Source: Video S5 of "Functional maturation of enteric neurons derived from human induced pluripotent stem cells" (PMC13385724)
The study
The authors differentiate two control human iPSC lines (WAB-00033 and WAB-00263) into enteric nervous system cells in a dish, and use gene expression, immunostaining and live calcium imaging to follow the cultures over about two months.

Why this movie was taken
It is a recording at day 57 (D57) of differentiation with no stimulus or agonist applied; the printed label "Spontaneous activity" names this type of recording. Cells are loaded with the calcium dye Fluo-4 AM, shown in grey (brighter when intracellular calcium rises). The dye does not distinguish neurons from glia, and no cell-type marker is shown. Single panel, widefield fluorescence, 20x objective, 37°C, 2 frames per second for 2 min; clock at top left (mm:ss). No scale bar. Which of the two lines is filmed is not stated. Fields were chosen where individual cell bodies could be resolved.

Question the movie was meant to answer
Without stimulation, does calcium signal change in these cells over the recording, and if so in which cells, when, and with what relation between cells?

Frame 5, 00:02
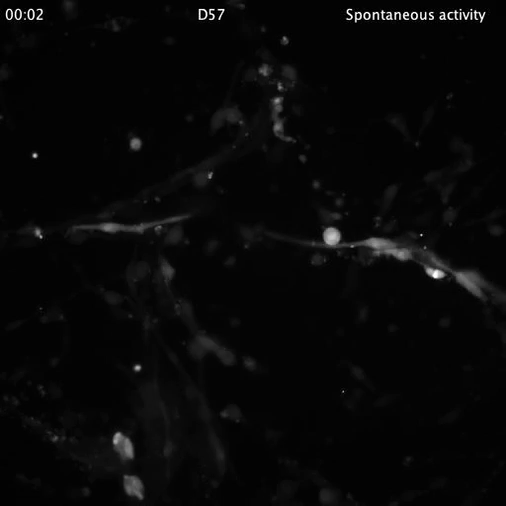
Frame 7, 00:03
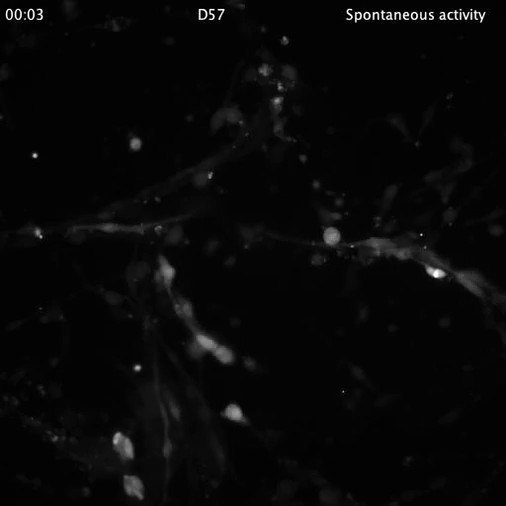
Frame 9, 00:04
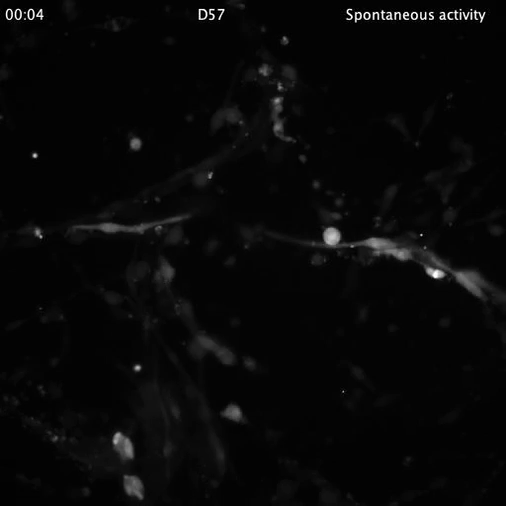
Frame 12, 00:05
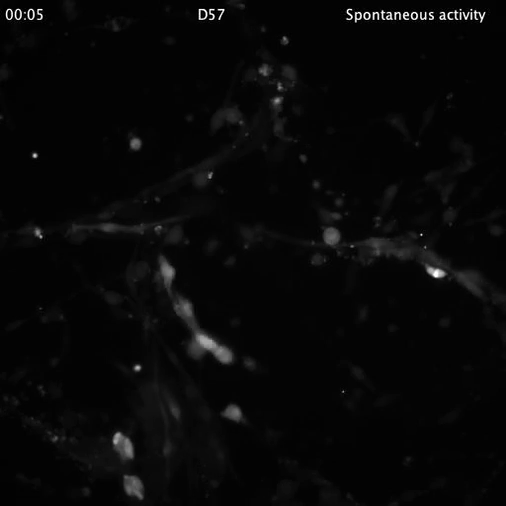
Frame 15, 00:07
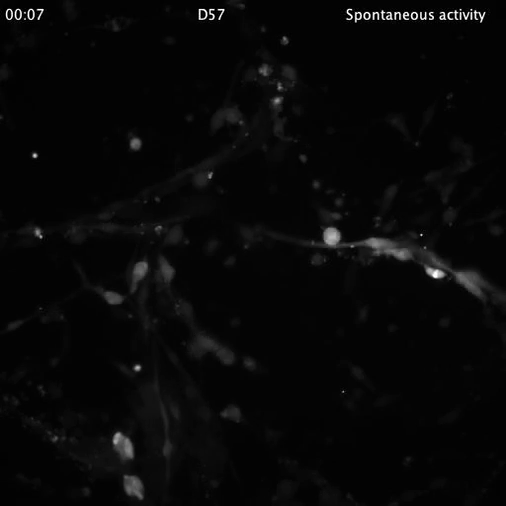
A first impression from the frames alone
A bright, calcium-steady cell is pulled each time the strand has a calcium burst. Seen: the brightest cell keeps its brightness but shifts by almost a tenth of its length at strand bursts, slides back as the strand dims, and rests once the strand stops near 00:58. Inference: the strand shortens or swells with its own calcium, so it may contain contractile cells, or neural cells may generate force. A culture described only as neurons and glia would not obviously do this. Force could also act as a signal to attached cells. Half-second sampling cannot show whether calcium or movement comes first.

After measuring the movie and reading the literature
Calcium bursts tug one neighbouring cell
In one recording of a two-month-old human enteric nerve culture, a bright cell whose own calcium signal is steady is shoved about a pixel at each of 24 calcium bursts of the strand it touches and then slides back; what produces the force, and in which cell type, was not tested.

What could not be tested comes first: no myosin block, no cell marker, no faster imaging and no second spontaneous movie exist here. The movement is measured; its cause is not.

On the right of this two-month human enteric culture, a strand of cells fires synchronised calcium bursts for about a minute. One very bright cell touching it has a steady signal of its own. At 24 of 24 bursts it steps down and left by more than 0.15 px, from 1.6 px at first to about 0.2 px at the end, then slides back. Resting scatter is 0.05 px. Its brightness is unchanged (1.006x), its far edge moves in 23 of 24, and adding the strand's glow to a still cell moves it only 0.01 px. Dots elsewhere stay still. Blur, overlap and stage motion fail.

Order is partly resolved. Pictures are 50 ms snapshots every half second. The cell moved before calcium in 0 of 24 onsets. In two (frames 52 and 71) calcium was already high and most of the movement came one frame later; the other 22 cannot be ordered. Calcium first is therefore favoured on two events.

Tightening of the strand is the preferred cause, at about 60%. The cell moves toward the chord of a bowed strand, a spot on the opposite edge moves the same way in 19 of 24, and apparent strand width does not grow. Against this, no shortening was seen, a spot farther left moves the opposite way in 24 of 24, a round cell bursting with the strand looks wider, and step size falls with time rather than following calcium amplitude (partial r 0.14). Swelling keeps about 30%.

The claim covers one cell beside one strand. Other bursting structures in the field mostly move no landmark; one faint spot by a second strand may move. None of four other movies is a clean repeat: D22 high potassium moves partly reversibly but begins before calcium rises, so perfusion contributes; the D43 movies show almost no returning movement.

The paper plots this strand as module 3, with hub cells; Figs 1-4, S5 and S6 show no displacement, and the text I read does not mention it. About 65% of D56 cells are HuC/D+ and 10% S100B+, so untyped contractile cells are possible. The nearest opened result is calcium-driven contractility of mouse enteric crest cells. New is a fast, repeated tug on a quiet neighbour in a differentiated human culture. Blebbistatin, fast transmitted light and actin/HuC/D staining would decide.

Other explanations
1) Blur, overlap or glow: null 0.01 px, far edge moves 23/24, equal-brightness pair differs in position. ~2%. 2) Stage shake, drift, focus, perfusion: landmarks still, half-max area 102-111 px. ~1%; the released movie may already be registered (inferred from its 506-px crop and from border strips in Fig S6), which would remove global motion but not create local motion. 3) Compression: still blocks probably frozen, but motion is graded and the mean contour shifts as a whole. <1%. 4) Swelling of strand cells pushing the neighbour: for, perpendicular outward shift, round cell appears wider, left spot moves oppositely; against, upper-edge spot moves with the cell and strand width does not rise. ~30%. 5) The bright cell contracts itself: flat dye signal, shape kept, but near-saturated core. ~4%. On cell type (separate question, no data): contractile mesenchyme/smooth-muscle-like versus neural, glial or crest-derived cells, about even.

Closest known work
Nearest, opened: PMC12876838, mouse embryonic enteric crest cells: calcium raises contractility and traction on collagen; 79/102 transients coincide with abrupt nucleus-speed change. Same: enteric crest lineage, calcium coupled to force. Left as new here: fast, reversible, repeated displacement of a calcium-steady neighbour by a synchronously bursting strand (24/24) in a differentiated human D57 culture, seen in one strand. PMC7675976 (opened): HL-1 heart cells, calcium-linked beating ~600 nm; true muscle cells. PMC4639702 (opened): enteric neuron tracking in gut; motion treated as that of the contracting preparation. Abstracts only: PMC6290013 (3 nm action-potential deformation in HEK cells); PMC7105375, PMC5660205, PMC4179426 (actomyosin contractility of axons and neurites); PMC3189240 (iPSC-derived neural crest stem cells driven toward smooth muscle).

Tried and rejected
Whole-field motion and glow shift: rejected. Dose relation between calcium and step size: rejected, partial r 0.14 after time. Direct strand tracking across bursts and orange arrows of a check: unreliable because brightness changes. Feature near (387,228): dropped, 11/24 downward and its glow null fails. Strand edge positions onset minus pre: unusable (one position gives -10 px width). Round cell as a no-strand control: failed as a control, since it bursts with the strand. Other active sites: left strand 1 of 47, lower axon 0 of 44 and cell (232,412) 0 of 34 steady landmarks move >0.2 px; two linked cells near (138,272) and (112,297) gave 6 of 43 and 7 of 40, mostly not significant, one stronger at (43,319); centre-strand spot (183,343) moves about 0.5-0.8 px with 6 bursts but is faint, beside glow. Thus a burst alone is not enough to cause visible movement. D22 high K+ as a repeat: rejected, movement starts before the global calcium rise.

